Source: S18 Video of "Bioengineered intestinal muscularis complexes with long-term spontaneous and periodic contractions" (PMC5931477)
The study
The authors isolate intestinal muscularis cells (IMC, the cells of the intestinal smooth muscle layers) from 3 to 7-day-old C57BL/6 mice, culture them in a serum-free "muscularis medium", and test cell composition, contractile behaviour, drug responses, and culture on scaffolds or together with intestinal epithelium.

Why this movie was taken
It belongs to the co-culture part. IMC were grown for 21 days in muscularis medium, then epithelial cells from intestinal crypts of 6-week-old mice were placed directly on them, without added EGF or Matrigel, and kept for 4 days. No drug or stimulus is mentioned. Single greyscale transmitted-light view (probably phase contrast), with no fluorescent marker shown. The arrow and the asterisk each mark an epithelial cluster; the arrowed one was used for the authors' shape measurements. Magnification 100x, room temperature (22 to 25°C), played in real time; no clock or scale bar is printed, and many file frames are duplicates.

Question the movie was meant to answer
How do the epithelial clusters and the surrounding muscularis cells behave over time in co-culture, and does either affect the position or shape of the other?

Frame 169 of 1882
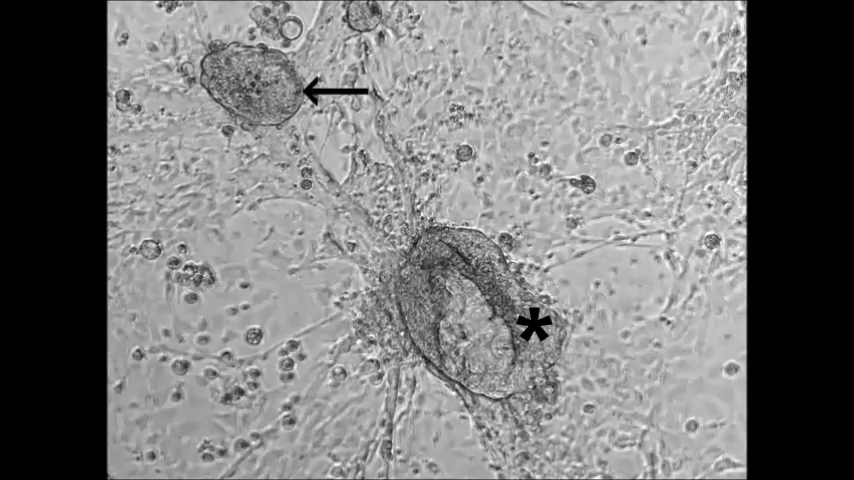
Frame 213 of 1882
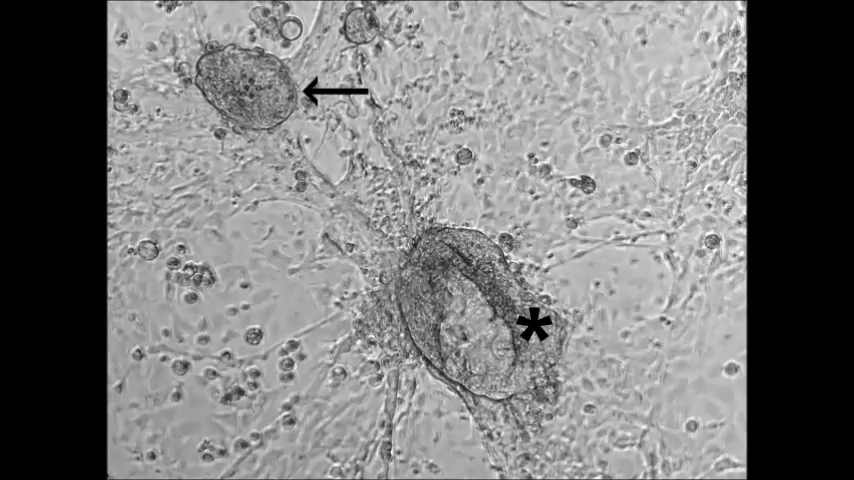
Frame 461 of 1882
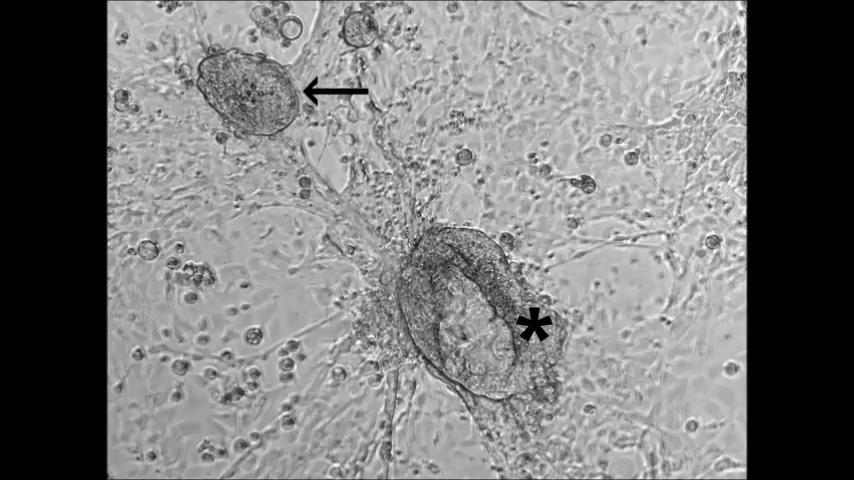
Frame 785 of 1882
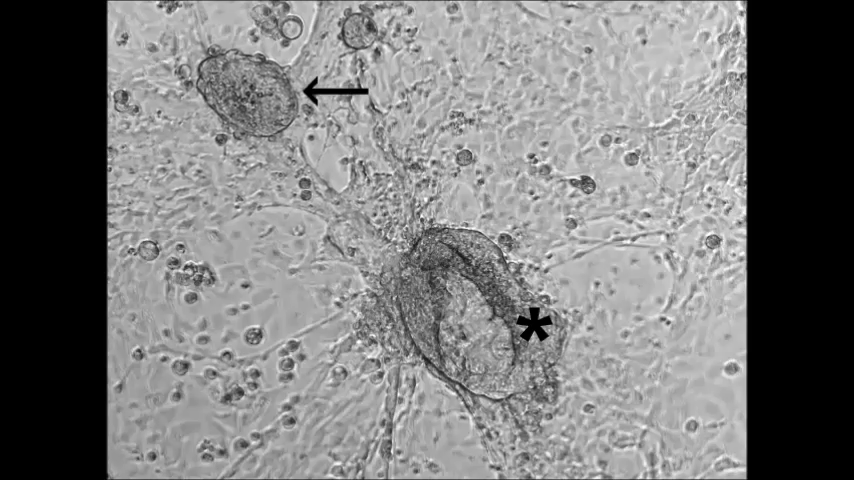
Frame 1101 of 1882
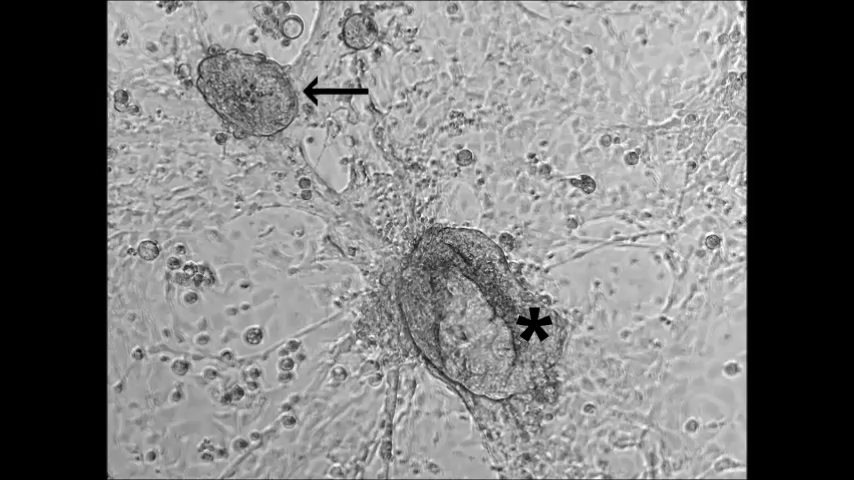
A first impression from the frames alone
The same slot in the cycle is filled by either of two opposing regions. The locked events are not all alike. Those near frames 169, 397 and 893 swing the arrowed cluster toward the small round cluster; those near 657 and 1157 haul it the opposite way. The order is swing, swing, haul, swing, haul, with one direction dominating at each slot. Two separately timed regions would not be expected to share slots so neatly. A trigger released by the tract may reach both sides, with the more recovered or better-coupled side dominating. Both may also contract each time, with only the net movement visible. This is inference from displacement.

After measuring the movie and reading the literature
Side pulls fall on every second muscle beat
In one dish of cultured mouse gut muscle, a strand beat steadily, and soon after each of five alternate beats the same epithelial ball was pulled a second time, upward in three cases and leftward in two, before these extra pulls stopped.

What could not be tested comes first. The muscle that pulls upward lies beyond the top of the frame, so whether it is silent during leftward pulls is unknown. Nothing here measures calcium or applies stretch, so cause and trigger are inference. All events come from one dish.

The events themselves are real. A muscle tract between two epithelial clusters contracts about every 121 file frames. On five occasions the tissue is pulled again as the tract relaxes, three times up and twice left. Still background and non-identical repeats exclude drift and copied frames. The directions are closer to perpendicular than opposite.

All five of five events follow even-numbered tract beats, at lags of 24-44 frames. With the up and left trains shifted independently, phase locking has p about 0.015 and exact alternation 0.019; both were chosen after seeing the pattern. A right-edge region fires at other phases.

Tissue round the asterisk tends to alternate stronger and weaker beats (mean-amplitude p 0.004-0.014, sign test 0.008-0.09). This fits a common two-beat driver only in part. Four of five events follow a clearly stronger beat. The event after beat 8 does not (1 of 6 patches), and strong beats 12 and 14 bring no event. Beat strength is thus neither necessary nor sufficient, and why the events stop is unknown.

Do both flanks contract each time? The left flank shortens in both left events and in none of the three up events. That speaks against a hidden left contraction during upward pulls. The reverse is open: the visible top strip shortens slightly in both left events, which could be weak contraction or shear. The first reader's statement that slots are shared is supported; its explanation by recovery, coupling strength or a mechanical trigger is untested. If each region is merely tied to the tract, avoiding the other's beats is unremarkable (probability 0.63).

The full pattern appeared in none of five other movies opened. S22 shows one bundle partly skipping beats, weakly locked; S12 holds both related and unrelated regions.

The source paper shows this movie as one pull to one centre (Fig 7G-H) and does not mention side pulls; Fig 4E and S6 Fig add only coupling in IMC and a stain. Regularly dropped beats between weakly coupled gut pacemakers are known, as is synchrony through muscle. What remains is a modest new arrangement of known coupling.

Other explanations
1. Independent regions and coincidence, about 20%. For: five events, post hoc tests, unlocked right-edge region; given tract-locked regions, random avoidance of shared slots has probability 0.63 and a 4-beat left rhythm filling the vacant slots 0.09. Against: p 0.015 and 0.019.
2. One source outside the field taking different routes, about 15%. For: the upward source is out of frame and left motion reaches the edge. Against: lateral motion follows the tract; not excluded.
3. Both sides contract each time and only the net is seen (first reader's alternative), about 14%. For: small top shortening in 2 of 2 left events. Against: left flank shows none in 0 of 3 up events.
4. Recoil, drift, edit, about 1%.

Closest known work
Nearest: PMC7494877 (opened, passages): in mouse-type intestinal pacemaker theory and diameter maps, weak coupling gives dropped waves at regular intervals and amplitude modulation at frequency steps. Same: coupled gut oscillators with regularly missed beats. Different: whole intestine along one axis; no two side regions sharing alternate beats.
PMC4740389 (opened, passages): weakly coupled model with dislocations; same differences.
PMC12373395 (opened, passages): organoids with different rhythms synchronise via smooth muscle, mechanical feedback proposed; chick, no slot sharing.
PMC5931477 (opened, source): sequential calcium between clusters.
PMC6131399 (opened, passages): directional rhythmic contraction on scaffolds.
Left as new: only the arrangement, 5 of 5 lateral pulls on alternate beats split 3 up and 2 left, in one dish.

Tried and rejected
Rejected: loop or splice, drift, recoil. Withdrawn from my own first draft: 'every event follows a strong beat' (beat 8: 1 of 6 patches), and 'never both at once' (top strip shortens in 2 of 2 left events). My earlier reading that the top shortens in-field in up events came from one strip affected by tissue leaving the frame; twelve strips show stretch or little change. Tract amplitude does not clearly alternate (p 0.34 mean, 0.08 sign). The amplitude window overlaps the lateral events, so event-beat amplitudes may be contaminated; early speed (p 0.002-0.018 by mean, 0.008-0.08 by sign) is less so. The six patches are not independent. Round-cluster tracker jumps in up events and was not used; first S22 tracks wrapped and were redone. No search hit for two flanks sharing alternate beats.

